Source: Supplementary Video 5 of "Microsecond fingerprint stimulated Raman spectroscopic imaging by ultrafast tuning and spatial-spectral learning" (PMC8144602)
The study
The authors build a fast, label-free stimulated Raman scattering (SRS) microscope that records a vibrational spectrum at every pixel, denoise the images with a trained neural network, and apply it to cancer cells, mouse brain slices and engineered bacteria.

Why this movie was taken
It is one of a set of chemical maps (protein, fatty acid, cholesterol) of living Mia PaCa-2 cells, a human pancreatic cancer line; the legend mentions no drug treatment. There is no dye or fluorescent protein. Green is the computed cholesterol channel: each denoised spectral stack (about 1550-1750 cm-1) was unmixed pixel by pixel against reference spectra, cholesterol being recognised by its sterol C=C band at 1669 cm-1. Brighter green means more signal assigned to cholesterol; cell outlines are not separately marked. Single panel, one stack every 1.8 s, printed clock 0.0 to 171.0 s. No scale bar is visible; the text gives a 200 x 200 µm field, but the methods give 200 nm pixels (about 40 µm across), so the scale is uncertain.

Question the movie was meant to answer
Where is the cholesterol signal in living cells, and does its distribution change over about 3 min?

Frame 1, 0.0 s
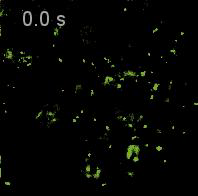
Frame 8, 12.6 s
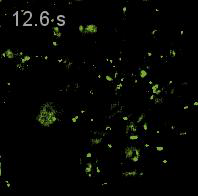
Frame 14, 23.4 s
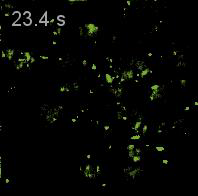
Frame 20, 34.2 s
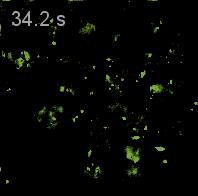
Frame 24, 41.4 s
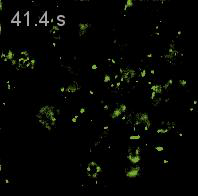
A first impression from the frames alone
One cell's broad sterol signal switches between states that outlast the known noise memory. Seen: the patch is full at 14-18 s and sparse at 23-29 s. It stays a weak mesh in the sampled frames from about 58 to 83 s, is bright at 86-103 s and specks at 109.8 s. It is back by 117 s, faint at 137-140 s, full at 151-153 s and nearly gone at 171 s. From the notes: total 1650 cm-1 signal there varies by about 2% and cell-free noise persists about 5 s. Inference: threshold flicker explains the lack of a 1650 cm-1 match, but noise with a 5 s memory does not easily explain a dim period of about 25 s. Something slower may push the assignment across threshold: laser or delay drift, sub-micrometre focus change, a small change in the cell's amide I band shape, or a weak real sterol change.

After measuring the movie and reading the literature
Flickering cholesterol patch needs only averaged noise
One cell's cholesterol patch does brighten and fade over three minutes, but all five videos look like rolling averages of about five scans, and noise averaged that way can produce such swings in an unchanging cell, although the same processing could not be tested on fixed cells.

The decisive test, fixed cells through the same processing, cannot be run: no fixed-cell movie, spectra or raw stacks are supplied. What follows shows noise is sufficient, not that it is the proven cause, and covers one patch.

The flicker is real in the pixels: the patch mean runs from 5.4 to 54.8 around 24.1, while raw 1650 cm-1 signal there varies by 1.5 %. Two distinct states are not shown. Values form one broad distribution and parts of the patch are only partly coherent. The 58-83 s stretch nearly regains the mean at frame 40.

The firm result concerns the clock. Frame-to-frame differences carry an isolated negative correlation at lag 5, as a five-frame running average gives and other windows tested do not. The mark is in 5 of 5 videos: 32 of 32 raw cell tiles, 26 of 32 cholesterol cell tiles. It is weaker in cell-free raw tiles (24 of 28). So each frame probably blends about 9 s, although the paper gives 1.8 s per stack; I found no mention of averaging in the passages searched.

The patch then shows no positive memory beyond that window: all 5 five-frame subsamples are negative. Averaged white noise gives a low run as long as observed in 5-8 % of traces, against 0.005 % unaveraged. A simulated unchanging cell with averaged, blurred noise and sparse unmixing gives similar variation (CV 0.31-0.35 against 0.42) and opposed cholesterol and protein changes; long runs appeared in 3 of 6 averaged settings and 0 of 6 unaveraged.

Evidence against is not trivial. Real denoised fluctuations used as noise match the amplitude but the long dim run in 0 of 12 detrended windows (1 of 12 undetrended). Pixel-independent noise is too weak. Denoised 1650 in this cell has somewhat slower memory. Some other places, 2 of 9 patches and 4 of 30 small discs, do change slowly, so the verdict must not be spread over the whole movie. Figure 2 also suggests the average diffuse cholesterol signal is real: it is present in 100-average fixed cells and falls after cholesterol extraction.

Field-wide drift is disfavoured: other patches do not follow this one and lateral shift is at most 0.1 px. Local axial or organelle movement stays open.

Verdict: the tens-of-seconds 'switching' in this patch is most likely processed noise, about 75 %. Useful lesson: treat these movies as roughly 9 s averages.

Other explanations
1. Local change in amide-I shape, or organelle/axial movement in this cell: about 12 %. For: the borderline long low stretch, 0 of 12 detrended real-noise windows matching it, and partly coherent quadrants. Against: no positive memory past 9 s, raw 1650 stable to 1.5 %. Not excluded.
2. Real reversible sterol change: about 5 %. No independent measure. Fig. 2l,n (HPbetaCD lowers the diffuse cell-body signal) and the diffuse signal in Fig. 2f 100-average fixed cells support a real AVERAGE diffuse cholesterol signal, so the static level may be biology; they say nothing about the swings.
3. Field-wide laser or delay drift: about 4 %. Patch vs all other cholesterol r = 0.20, whole-field protein 0.21, raw field -0.12; 8 of 8 other patches within -0.18 to 0.17.
4. Field-wide focus or lateral drift: about 3 %. Lateral shift of the 1650 videos <=0.1 px; neighbouring punctum r = 0.04, although its own cholesterol CV is 0.31 and raw CV 0.11.
5. Codec or repeated frames: about 1 %. All 95 successive cholesterol frame pairs differ (3.3-4.7 grey levels).

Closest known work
Nearest opened: PMC8144602, the source. Same movie, denoiser and unmixing, with residual error shown for fixed cells. Left as new: only the technical point that 5 of 5 videos carry a ~5-frame averaging mark not found in the text, and that one patch's flicker does not need a slow biological process.
PMC6031114 (opened, passages): Raman unmixing in plant cell walls; same warning that processing and noise alter component maps; static tissue, no time series.
PMC12322629 (opened, passages): polarisation SRS of cholesterol; overlapping peaks and motion/power noise as problems; C-H region, droplets, no such patch flicker in passages read.
PMC4302291 and PMC6060072 (search openings only, not opened): tagged-cholesterol SRS; fast spectroscopic SRS by sub-sampling.
Slow-looking swings from a running average of noise (Slutsky-Yule effect) are established knowledge, recalled; one search found no matching biology case.

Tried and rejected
Two-state switching: not needed. Field-wide drift and lateral drift: disfavoured. Other averaging windows: wrong lag. Pixel-independent noise alone: too weak.
Blanket claim that all cholesterol flicker is noise: rejected. Lag-5 autocorrelation exceeds the 97.5 % averaged-noise limit (0.26) in 2 of 9 hand-placed patches (0.36 and 0.33), in 0 of 19 large discs and in 4 of 30 smaller discs. So slow change does exist at some places, and the test can detect it; whether that is biology is not established.
An earlier cell mask was strict and left only 4 cell tiles, so the tile count was redone with a protein-based mask.

